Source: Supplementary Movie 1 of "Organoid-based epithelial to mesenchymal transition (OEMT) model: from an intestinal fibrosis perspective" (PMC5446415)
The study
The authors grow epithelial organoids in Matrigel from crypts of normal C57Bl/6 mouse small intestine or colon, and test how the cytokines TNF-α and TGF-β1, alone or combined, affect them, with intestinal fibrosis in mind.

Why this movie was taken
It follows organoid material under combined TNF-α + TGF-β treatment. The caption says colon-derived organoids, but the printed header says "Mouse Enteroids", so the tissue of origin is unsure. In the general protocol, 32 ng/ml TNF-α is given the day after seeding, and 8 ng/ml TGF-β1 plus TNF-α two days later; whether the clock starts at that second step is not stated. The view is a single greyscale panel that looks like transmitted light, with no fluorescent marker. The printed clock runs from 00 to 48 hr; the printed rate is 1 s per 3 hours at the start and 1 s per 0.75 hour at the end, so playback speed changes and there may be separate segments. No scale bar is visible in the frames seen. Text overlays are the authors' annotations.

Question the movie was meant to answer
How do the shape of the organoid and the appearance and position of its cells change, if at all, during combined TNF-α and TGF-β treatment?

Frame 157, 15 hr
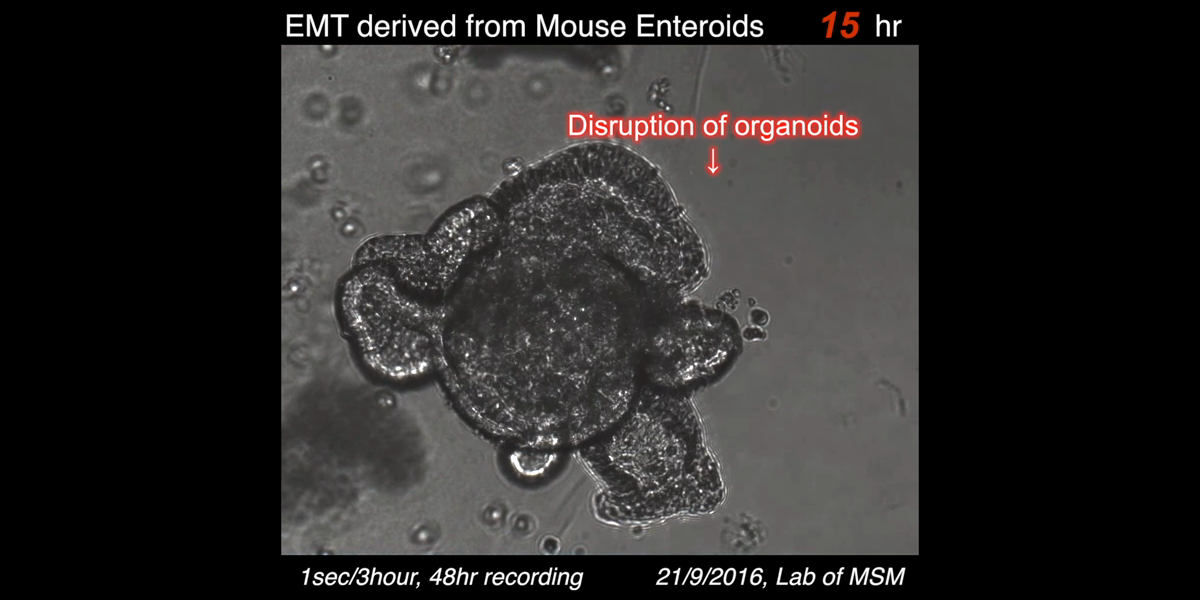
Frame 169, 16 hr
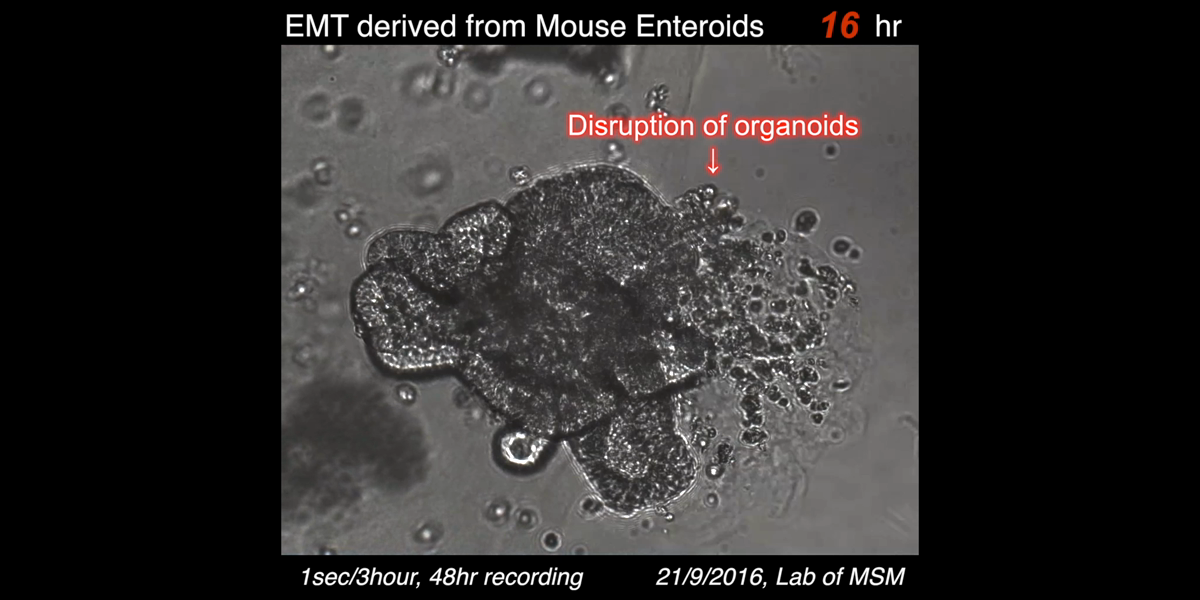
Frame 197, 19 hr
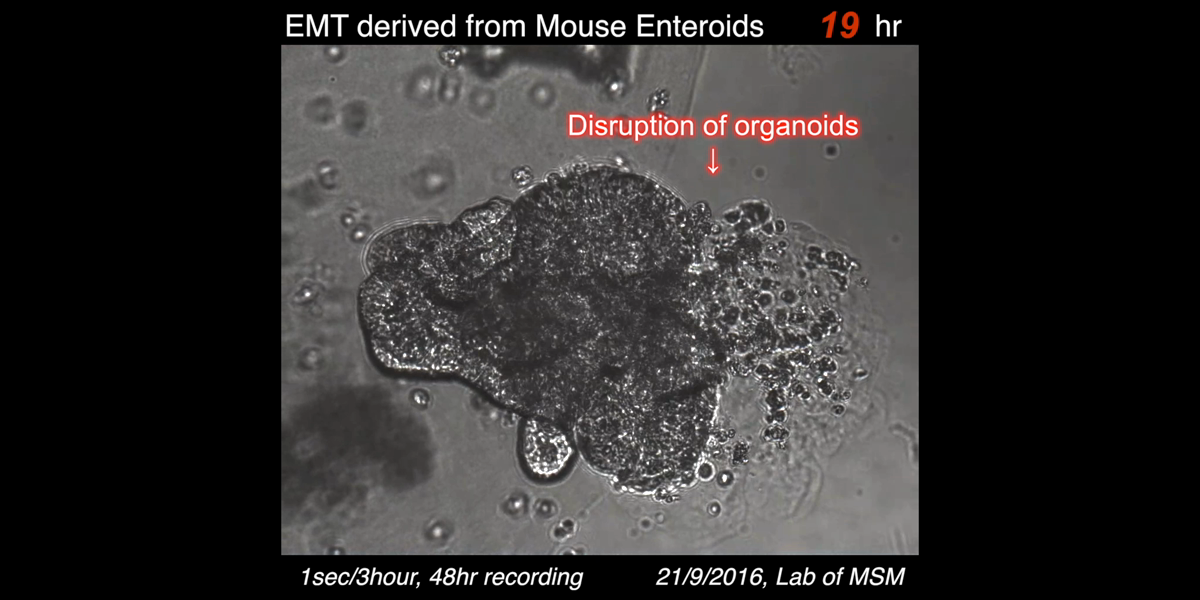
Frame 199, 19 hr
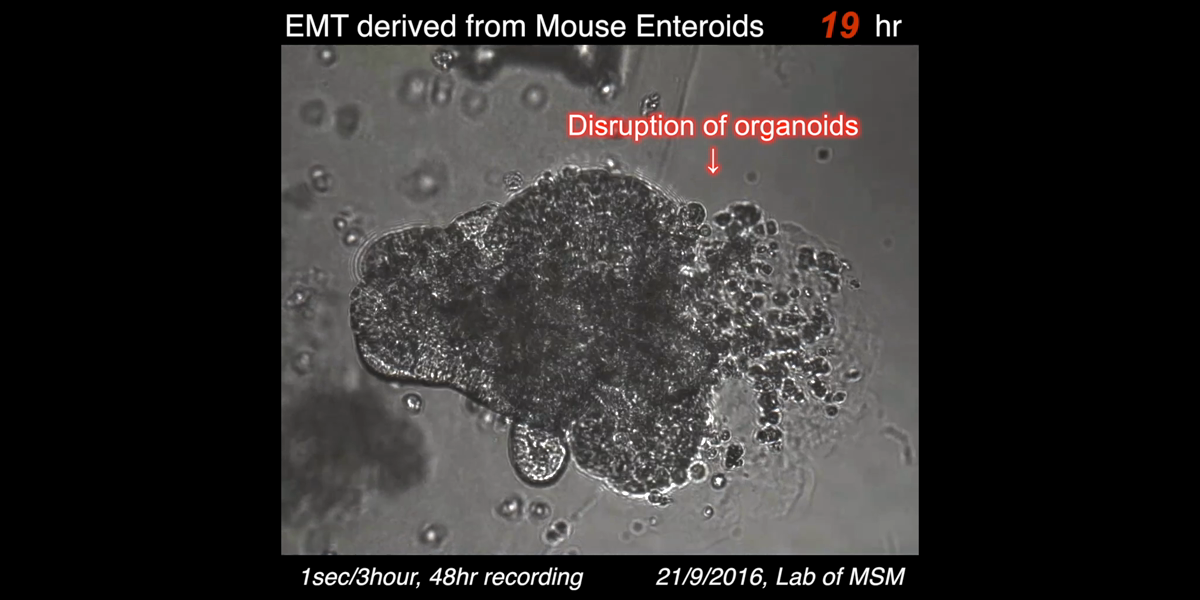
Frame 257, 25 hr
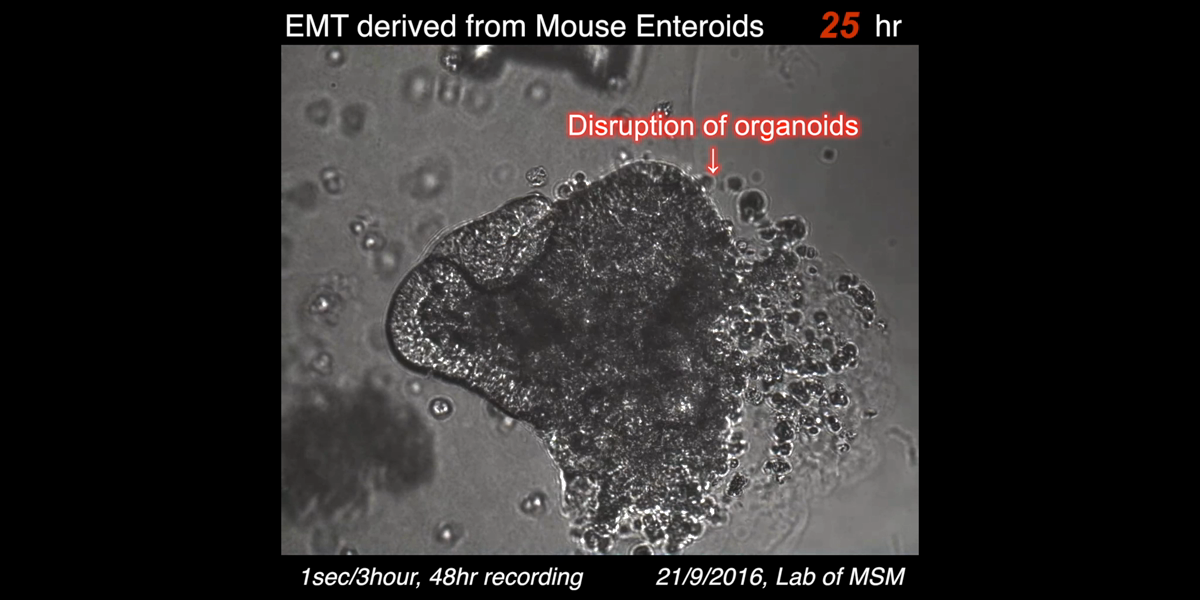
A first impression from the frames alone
Many of the labelled 'mesenchymal' cells may come from a sudden burst rather than from cells migrating out of the epithelium. Frames: round bodies leak out at 15 hr. A broad fan appears within about one image step at 16 hr, and much of that area is later labelled EMT (25 hr) and mesenchymal (41 hr). The bodies stay mostly round, move with their neighbours, and show no traceable spindle shape or protrusion. Inference: burst expulsion could place epithelial or dead cells outside an organoid and make them look like EMT outgrowth. This is a possible confounder for outgrowth readouts in cytokine-treated organoids. Focus limits and the labels hide some cells.

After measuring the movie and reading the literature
Burst debris fills the field labelled EMT
In this one movie a cytokine-treated gut organoid bursts at about 16 hours and throws out a fan of round bodies, and most image patches followed in the field the authors later label as cells turning mesenchymal trace back to that burst (28 of 31 at 26 hours), but almost none of those outside at the end can be traced (1 of 12 at 46 hours).

The movie follows one gut organoid under TNF-alpha plus TGF-beta1. The first reader suspected that many bodies later labelled mesenchymal came from a burst. The test needed is to trace labelled bodies back to the burst. It supports the idea for the 'EMT' label and does not support it for the final 'Mesenchymal cells' label. Tests of life, death and lineage cannot be run on this movie.

Burst. A few round bodies leak beside a right-hand bud from frame 155. Between two consecutive images, about 11 minutes apart, a broad fan appears: textured field rises from 13% to 43%, textured area from about 10,700 to 29,100 px. The exposure step comes later.

Tracing. With lettering masked and every track checked in both directions, patches tracing back to just after the burst were 28 of 31 at 26 h, 26 of 33 at 32 h, 21 of 30 at 35 h and 16 of 27 at 38 h. Then it fails: 5 of 17 at 41 h, 3 of 14 at 43 h, 1 of 12 at 46 h. Background patches passed in 14 of 15 and shifted only 6-9 px. A lost track does not show a new origin, and patches are texture, not segmented cells.

Motion. Up to frame 360 the fan moves largely as one sheet: a smooth fit explains 96-98% of squared motion in three windows, 84% in a shorter one. Afterwards it falls to 64-79%. The margin first goes out, then is drawn back about 60 px at about 34-43 h, and bodies later move out again.

End. Compact bodies outside are round (median axis ratio 1.25-1.53, none above 2.5). But a thin veil with faint polygonal outlines and long edges lies around them, so flat cells are possible; the first reader missed this. Round bodies also bead off the upper-left wall, making continued shedding a strong rival.

Paper and literature. All six figures were opened. The authors report disruption and death, and say most cells may die while a minority turn mesenchymal. Fig 4B shows fibre-like alpha-SMA-positive cells, so their EMT staining is not refuted. Burst debris as a confounder is not discussed. Pressure rupture is known in pancreatic organoids; a later human study reads lost integrity as migration.

Judgement. Seen: a sudden rupture, and burst material filling the EMT-labelled field until about 38 h. Untested: its cause, the cells' fate, and whether it recurs. One organoid, no control movie.

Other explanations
1. Individual EMT migration made the 16 h fan. Against: one image step of about 11 min, coherent tracks, round bodies. 0.05.
2. Later outgrowth of flat mesenchymal or epithelial cells, with round bodies carried on top. For: veil, faint polygonal outlines, margin contraction then second outward movement after about 41 h; fixed colon samples with fibre-like alpha-SMA-positive cells. Against: no spindle cell can be followed; heavy compression; the veil is already there at the burst. 0.35 as a contributor at 41-48 h; can coexist with the burst.
3. Continuing shedding of cells from all edges. For: only 1 of 12 late patches traces to the burst, and round bodies bead off the upper-left wall at 40-46 h and the lower edge at about 24 h. Against: none decisive; failed tracking alone does not show a new origin. 0.45 as main source at 46-48 h.
4. Gel movement, focus or splice artefact. Against: 14 of 15 background patches move only 6-9 px over the whole span and the jump precedes the exposure step. 0.03. Light or handling damage as trigger cannot be excluded without an untreated movie.

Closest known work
Nearest: PMC7903752 (opened): pancreas-derived organoids inflate and suddenly collapse, modelled as shell rupture under luminal pressure with outflow. Same: sudden rupture. Differs: no cytokines, no cell fan described in the passages read, no EMT readout.
PMC5446415 (source, opened): disruption and death reported; surrounding cells read as migrating.
PMC11282153 (opened): human colon organoids under TNF-alpha then TNF-alpha + TGF-beta1; lost integrity read as cells migrating out, with vimentin and fibronectin up and E-cadherin unchanged. No tracking in the passages read.
PMC12920202 (opened): TNF-alpha, IL-1beta and IFN-gamma raise apoptotic cells in the lumen of mouse small-intestinal organoids; no burst found with my search words.
Left as new: tracking that ties most of one EMT-labelled field to one rupture. A search for passive displacement mistaken for migration gave nothing matching in titles or abstracts, which is not proof of absence.

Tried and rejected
Unmasked tracks to 465: some locked on lettering; replaced by masked two-way tracks. Hand-picked late tracks: two merged, one swapped identity. Front position by 99th percentile of texture: spoiled by floating debris. Area collapse at burst: mask merged with debris and surroundings, inconclusive. Polygonal outlines at 43-48 h as definite cells: not accepted because of compression. Drift from the left strip: early steps contaminated by the opening transition, so background patches were used instead.

